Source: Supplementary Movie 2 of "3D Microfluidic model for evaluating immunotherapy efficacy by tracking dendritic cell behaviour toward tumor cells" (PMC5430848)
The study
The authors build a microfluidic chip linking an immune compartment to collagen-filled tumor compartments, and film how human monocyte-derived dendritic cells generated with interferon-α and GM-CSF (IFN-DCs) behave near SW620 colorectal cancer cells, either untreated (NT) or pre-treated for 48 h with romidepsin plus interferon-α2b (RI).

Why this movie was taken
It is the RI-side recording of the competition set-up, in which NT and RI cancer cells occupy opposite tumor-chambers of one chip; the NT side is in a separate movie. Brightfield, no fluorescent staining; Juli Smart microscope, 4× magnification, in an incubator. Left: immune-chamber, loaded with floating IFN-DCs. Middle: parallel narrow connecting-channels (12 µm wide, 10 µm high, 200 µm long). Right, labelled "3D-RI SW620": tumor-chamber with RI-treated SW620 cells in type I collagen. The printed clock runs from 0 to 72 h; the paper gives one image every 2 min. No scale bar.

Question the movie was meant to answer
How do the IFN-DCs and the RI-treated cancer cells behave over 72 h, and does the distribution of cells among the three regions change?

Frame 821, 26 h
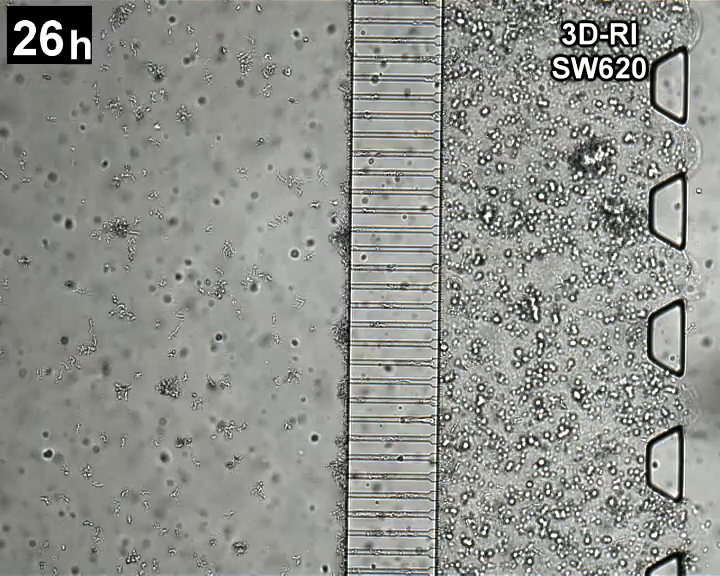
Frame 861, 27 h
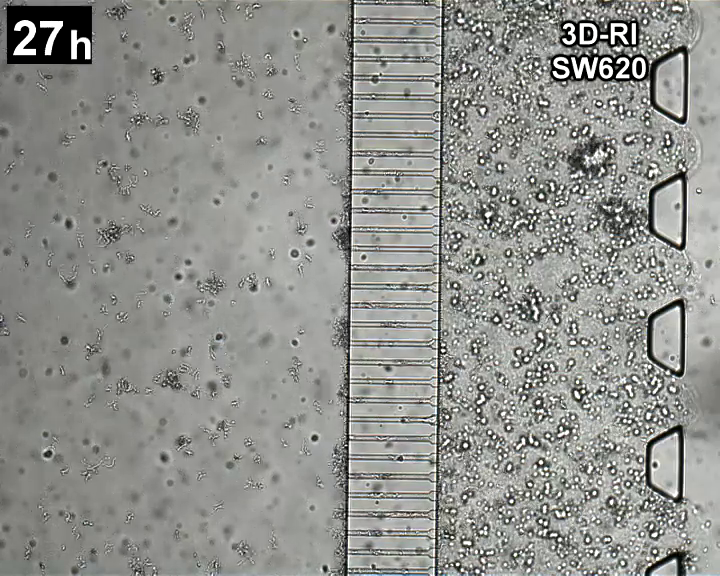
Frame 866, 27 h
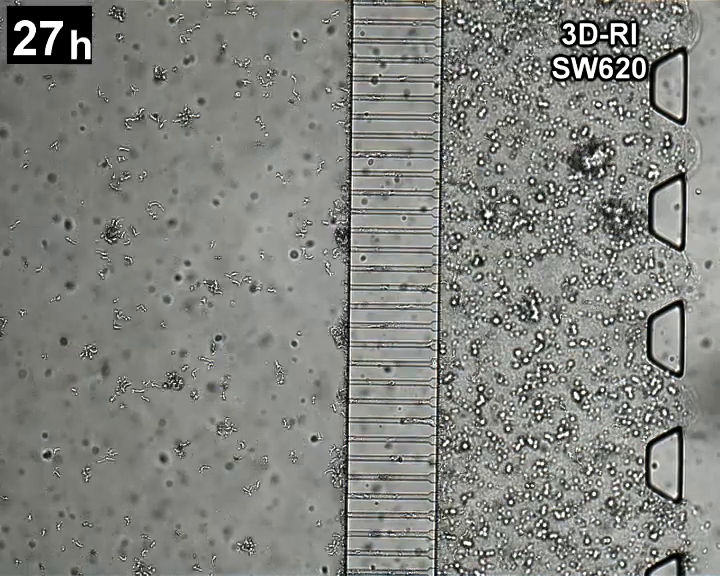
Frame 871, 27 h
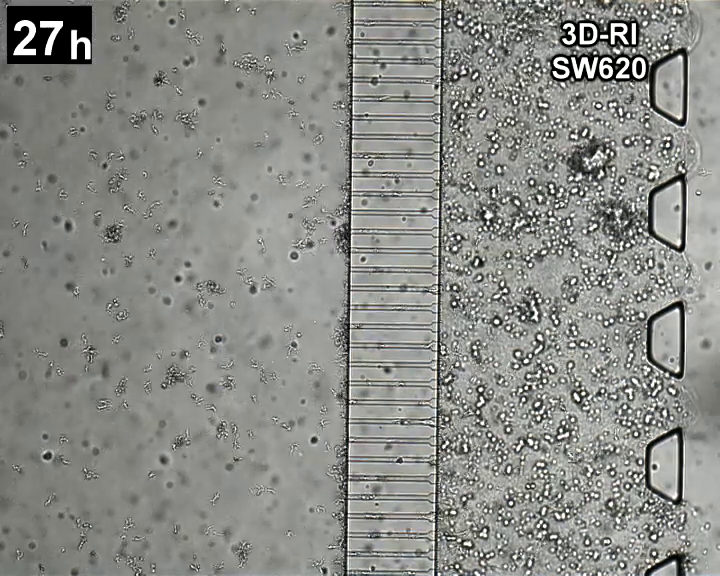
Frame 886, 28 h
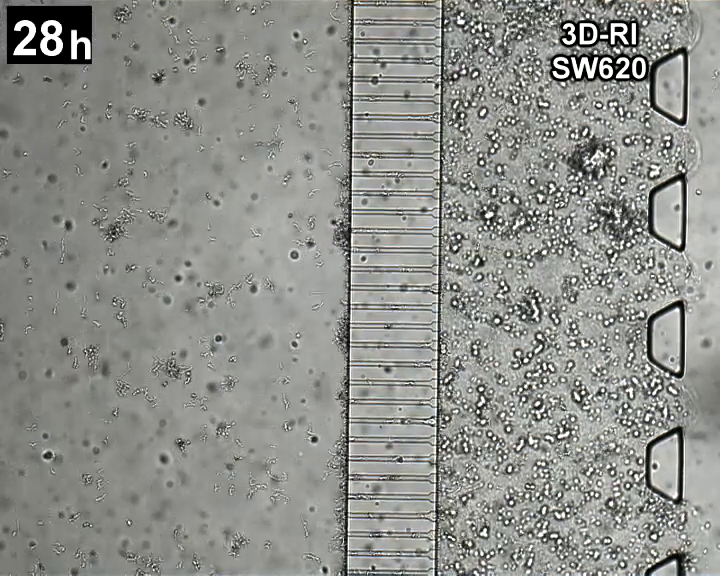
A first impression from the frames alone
The most persistent DC heap and a lasting DC cluster lie roughly level with the large SW620 clumps. Seen: from about 26 to 39 h the darkest entrance heap and a long-lived cluster deeper in the immune-chamber sit at about the same height as the lower large clump and the small clump nearer the exits. Established: straight parallel channels can carry a local cue from gel to chamber with limited lateral mixing. Inference: clumped or dying cancer cells may act as point sources, so recruitment could be patterned by local tumor structure instead of being uniform along the wall. With so few mounds the alignment may be chance, and other heaps form elsewhere.

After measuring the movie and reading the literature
Immune-cell heap facing tumor clump is probably coincidence
Only one of three heaps of dendritic cells at the channel entrances sat level with large cancer-cell clumps, the biggest single clump faced no heap, and the overall match was no better than chance could give.

Dendritic cells gather at the mouths of narrow channels that lead to a gel holding drug-treated cancer cells. The first reader saw a dark heap, a lasting cluster behind it and a row of cancer-cell clumps at one height, and suggested that clumps act as local sources of attractant.

The wider pattern fails the tests that could be run. Only one of three heaps (y=231, 337, 456) is level with a large clump, and the largest single clump (y=156) faces almost bare wall. Heap and clump profiles correlate at r=0.17, p=0.20 in 26-39 h. Pooled with the untreated side they give r=0.17, p=0.13, and no time window is significant. Early on, with clumps already visible, the treated-side correlation is negative. All treated-side distance tests gave p of at least 0.28. Heaps implanted at all three clump levels were detected, so a strong match would have shown; a weak or single-site one might not.

The coincidence itself is real. The upper heap, the strongest mid-chamber cluster (y=228) and the clump row (y=211-221) lie within about one channel spacing. The heap is the darkest of the three in 92% of that window, but the lowest heap outlasts it. Four other clusters were equally persistent.

Several results lean the other way. Sampled only at channel mouths, heaps and clumps correlate at r=0.31, p=0.04. Some untreated-side tests and some late channel measures are nominally positive. The upper heap also slid about 40 px to the clump level by about 31 h. None of these is corrected for the many tests made. The device's posts fit the same three heaps with p=0.039 and fail on the other side, showing how easily three heaps match something.

What is seen is cell aggregates and their positions. Why they sit there is untested: no gradient, no single-cell entry count and no cancer-free movie is available. My inference is that self-clustering at a crowded entrance overlapped one clump row by chance (about 70%). Stalled cells in certain channels may also hold cells back.

The source paper reports entrance crowding, and its track overlay shows crossings at many levels. The figures and supplement passages read contain no along-wall analysis. Self-clustering of monocyte-derived dendritic cells without tumor cells is known. What would be new, clump-directed heaps, rests on one heap and is not supported.

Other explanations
1. Clumps as local point sources (about 12%). For: heap drift; channel-mouth r=0.31, p=0.04; the nominal NT positives above; late RI channel results: activity-clump r=0.30, p=0.04 at 39-55 h and occupancy-clump r=0.31-0.38, p=0.04-0.06 after 39 h. Against: largest single clump unmatched; negative early correlation; activity-clump r=0.22, p=0.13 at 26-39 h. An idealised 1/r source already has half-maximum width of about 220-520 px (0.5-1.1 mm) at the gel wall, much broader than a heap. No gradient was imaged.

2. Stalled cells and channel traffic (about 10%). For: cells stall near entrances at y=229 (about 30-50 h) and y=324 (about 17-27 h), near heap levels; activity-heap r=0.49, p=0.04 at 55-72 h. Against: a stalled channel at y=381 has no heap; occupancy-heap r=0.14, p=0.21 at 26-39 h.

3. Patterning by medium-side posts (about 5%). For: RI p=0.039. Against: not on the NT side.

4. Imaging artefact (about 3%). Drift, splice steps and static wall marks exist; the heaps are visibly made of cells and survive their removal.

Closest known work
Nearest: PMC5430848 (source, opened): same chip and recording; reports entrance crowding on the RI side and CXCR4/CXCL12 dependence. Left over: only the position of heaps along the wall, which did not pass the tests.
PMC6783514 (opened, passages): human monocyte-derived DCs form homotypic clusters, more on non-adherent surfaces, reduced by CD18 block. Same: DC self-clustering without tumor cells. Differs: culture dish, DC protocol, no channels.
PMC7804120 (opened, passages): neutrophil-like cells swarm to zymosan clusters. Same: gathering at local sources. Differs: cell type and arrayed particle sources.
PMC5630614 (opened, passages): leukocyte trajectories toward tumor cells in a related chip; no along-wall heap analysis in the passages read.

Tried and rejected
Raw texture without static subtraction: dominated by fixed marks, so a low temporal percentile was subtracted. Automatic channel fitting failed; fixed 19-px spacing used. The first channel-activity run dropped 273 of 574 steps as noisy and was repeated without dropping. Hand-picked NT clumps gave p=0.015 one way and 0.07 the other; not stable to threshold and clump number. NT mid-chamber cluster rows do match NT heaps (r=0.43, p=0.02), but RI rows do not (r=0.04). Not done: counts of single-cell entries per channel (activity is a pixel-change index), NT channel traffic, any gradient measurement.

